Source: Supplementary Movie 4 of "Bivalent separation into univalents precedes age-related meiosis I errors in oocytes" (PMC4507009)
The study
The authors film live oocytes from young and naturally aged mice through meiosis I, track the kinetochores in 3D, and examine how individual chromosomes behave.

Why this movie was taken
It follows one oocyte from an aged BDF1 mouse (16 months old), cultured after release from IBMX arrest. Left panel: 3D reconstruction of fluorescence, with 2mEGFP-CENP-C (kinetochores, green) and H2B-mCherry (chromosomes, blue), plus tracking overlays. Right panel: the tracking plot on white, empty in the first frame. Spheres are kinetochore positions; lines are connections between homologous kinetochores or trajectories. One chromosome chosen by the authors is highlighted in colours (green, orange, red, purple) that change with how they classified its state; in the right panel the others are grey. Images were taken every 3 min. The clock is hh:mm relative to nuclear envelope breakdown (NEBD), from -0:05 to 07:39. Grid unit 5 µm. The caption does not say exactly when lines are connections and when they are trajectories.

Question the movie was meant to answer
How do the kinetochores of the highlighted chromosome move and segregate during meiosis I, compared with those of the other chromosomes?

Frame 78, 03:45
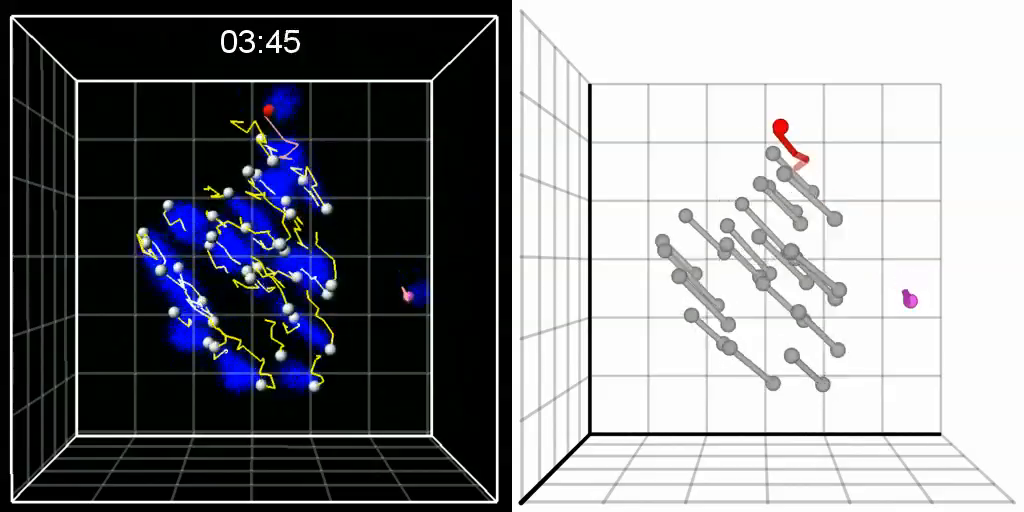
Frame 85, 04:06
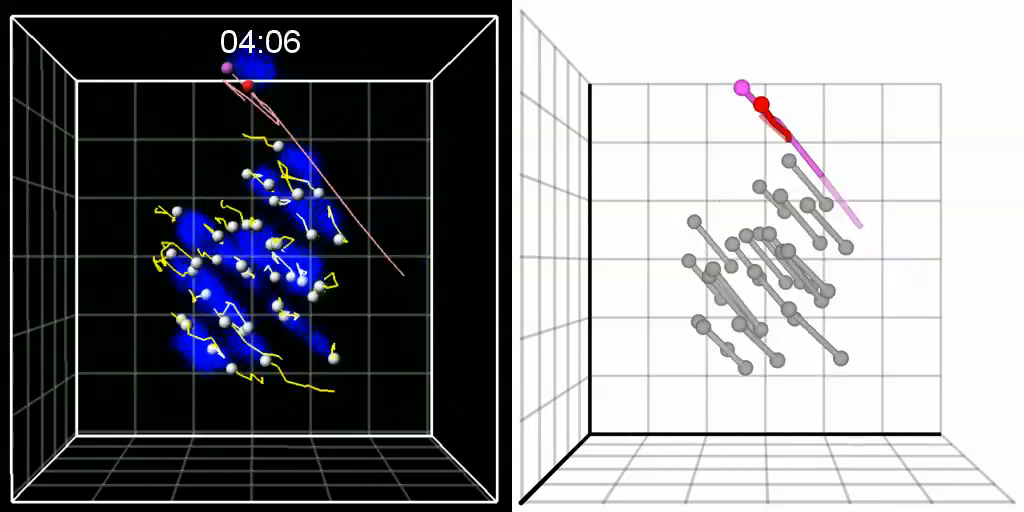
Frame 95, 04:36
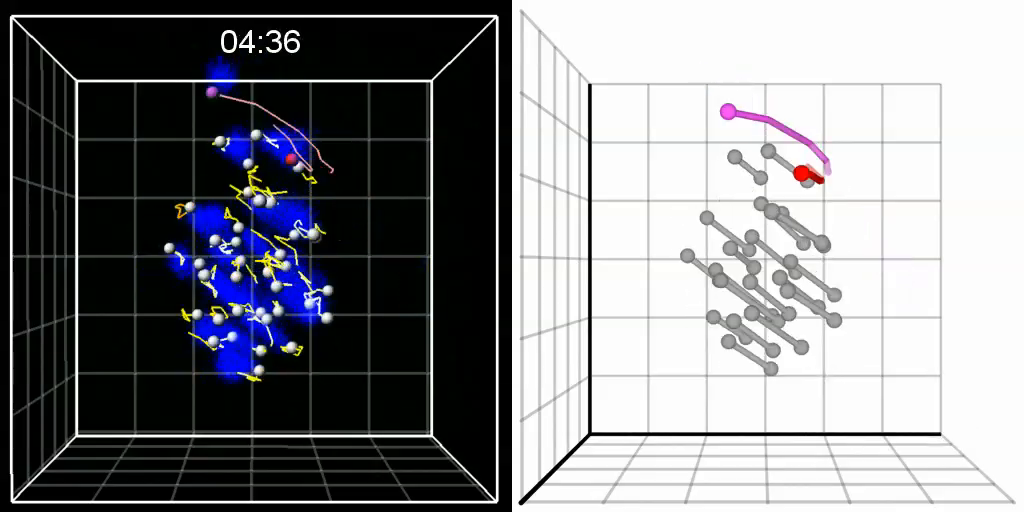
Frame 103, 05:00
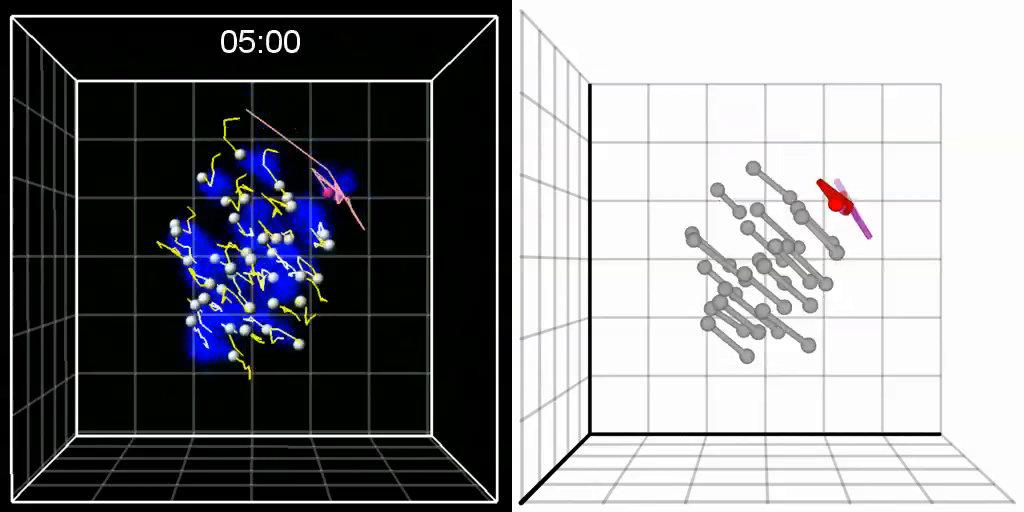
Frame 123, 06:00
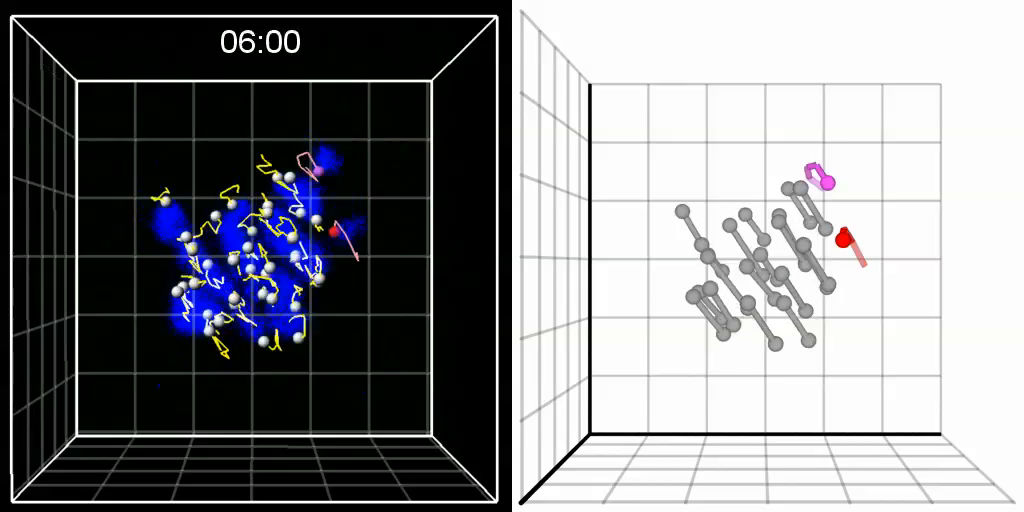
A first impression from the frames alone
Both univalents stay on one side of the spindle for almost four hours and keep that side as the spindle turns. Seen: from 03:45 the two unlinked homologues run back and forth along the spindle axis, with excursions up to about 15 µm, but they are always on or near the same lateral edge of the band, never its opposite flank. The bivalent was already peripheral in that region at 00:18-01:21. As the common axis turns, this edge moves from upper flank to side (06:18) and then to the top of the plate (07:00-07:24), so the univalents keep their place relative to the spindle. Inference: free univalents would be ruled by axial motion on a persistent microtubule bundle with little exchange around the circumference. This could explain why the two keep meeting and are partitioned in neighbouring rows at anaphase. The note text treats their routes as shared but does not explain the hours-long lateral confinement. The view is a projection, so travel in depth is not excluded.

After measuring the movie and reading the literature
Separated chromosomes shuttle lengthwise, with little sideways wandering
In one ageing mouse egg, the two halves of a broken chromosome pair ran lengthwise along one visible edge of the spindle for nearly three hours, but they drifted about 5-6 µm apart in 3D, one left the edge before division, and neither was held sideways more tightly than ordinary chromosomes.

The tests that would settle the interpretation cannot be run here: no 3D tracks, no microtubules, no cutting. Those that could be run mostly went against a special confinement.

In one ageing mouse oocyte one bivalent stretched, separated, and its halves ran between the poles. The first reader saw both stay on one lateral edge for almost four hours and proposed a persistent bundle with little circumferential exchange.

The picture holds for part of that time. Measured against the intact bivalents, from 03:45 to 06:33 red lies at or beyond the same projected flank in 57 of 57 frames and purple in 96% of the 48 where it is visible, while they travel 15-23 µm axially. The edge follows the in-plane turn of the spindle. From 06:42 red moves inward and is at the edge in 0 of 13 later frames; purple is there in 13 of 13. So 1 of 2 univalents fits the whole claim.

Sideways confinement is ordinary. Lateral displacement matches that of intact bivalents over 6-30 minutes and, with identity swaps not excluded, over 60-120 minutes. Only axial motion is larger, 4-8 times at 18 minutes. This meets part of the reader's own refutation criterion.

The view hides a divergence. The paper's 3D distance and angle plots (Fig. 2c,d) imply 1-2 µm across the spindle early, but 5-6 µm from about 06:00, when the movie shows 1 µm or less between them. Purple vanishing behind red at frames 127-129 agrees. One narrow bundle shared to the end is untenable for this pair. Conversely, offsets of 5 µm or more exclude full circling before 06:33. Red's inward move is unexplained: the spindle-roll test did not support roll.

Elsewhere, 0 of 2 movies measurably repeat a shared edge. In Sycp3-/- one univalent holds a flank after first shifting there, the other stays more central. The other aged movie agrees by eye only (axis failed). In a CD-1 figure the two units sit apart laterally. Supplementary Figure 3 pairs vary: some keep low angles, others reach 80-90°.

The simplest account, inferred, is lengthwise force with slow ordinary drift from a peripheral start; about a quarter of independent second univalents would sit on that flank anyway. Cause is untested. The paper plots axial motion, distance and angle, not lateral position. Shuttling along the same arc is known in fly oocytes (PMC2615114). What remains is one mouse case and a warning about projection.

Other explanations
1. Persistent peripheral microtubule bundle shared by both (first reader). For: straight runs along the flank; in Supp. Fig. 3b, i and j the homologue axis angle stays mostly below 20° for long periods, compatible with a small perpendicular separation in those pairs. But low angle is also expected when the two sit at opposite narrowing poles. Against: in this pair they end about 6 µm apart across the axis; in Supp. Fig. 3d, e, f angles reach 80-90°. Shared bundle to the end in this oocyte 0.07; separate persistent lanes about 0.2 (lowered: no tighter than bivalents to 90-120 min).
2. Neighbour blocking. For: intact bivalents equally confined sideways, the reader's own refutation criterion. Against: offset kept at the poles where there are no neighbours (frames 78-90), and red later projects inside the plate. About 0.3 as a contributor.
3. Full circling in depth: about 0.05 before 06:33. That projection hides a growing separation: about 0.85.
4. Red's late inward move is spindle roll, not migration. For: perpendicular separation stays about 6 µm from 5.0 to 5.6 h while the in-plane difference rises from 2.5 to 4-5 µm; Fig. 2 legend notes rotation. Against: no significant opposite shift of near and far bivalents at frames 133-142 (slope -0.14, shuffle s.d. 0.17); 142-150 gave 0.76 (s.d. 0.31), the opposite sign to that expected if red is nearer. Undecided, about 0.4.

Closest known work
PMC2615114 (opened, passages; Hughes 2009, Drosophila oocytes): nearest. States that separated achiasmate homologues were always observed on the same arc of the spindle, asks whether they move back and forth along it, and films rejoining and separation. Same: unlinked homologues shuttling along one side of an acentrosomal spindle. Different: fly, threads join the homologues. What is left as new here: one mouse pair, with lateral mobility compared to bivalents, diverging about 6 µm in 3D.
PMC4507009 (opened; source): axial oscillation of these univalents, no lateral analysis.
PMC12457643 (opened, passages; mouse Kif11): inner and outer regions of the equator differ in chromosome stretching; no univalent lanes in the passages read.
PMC4755749 (opened, passages; human): 95% of univalents aligned in the spindle centre; no tracks in the passages read.
PMC3898714 (seen in search only).

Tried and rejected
- Needed but impossible here: cylindrical coordinates from 3D tracks, microtubule imaging, laser cutting.
- Per-frame depth from sphere radius: false separations of 10-48 µm where trails overlap; only clean fits used, and these are partly inconsistent early on.
- Roll of the spindle: not supported at 133-142 and of the wrong sign at 142-150.
- Axis of the aged BDF1 movie: plate PCA and pair vectors failed.
- First tracklets were too short (66 of 630 reached 8 frames); re-linked with global assignment and gaps, with swaps not excluded.
- Shared single track to the end: rejected for this pair by Fig. 2c,d.

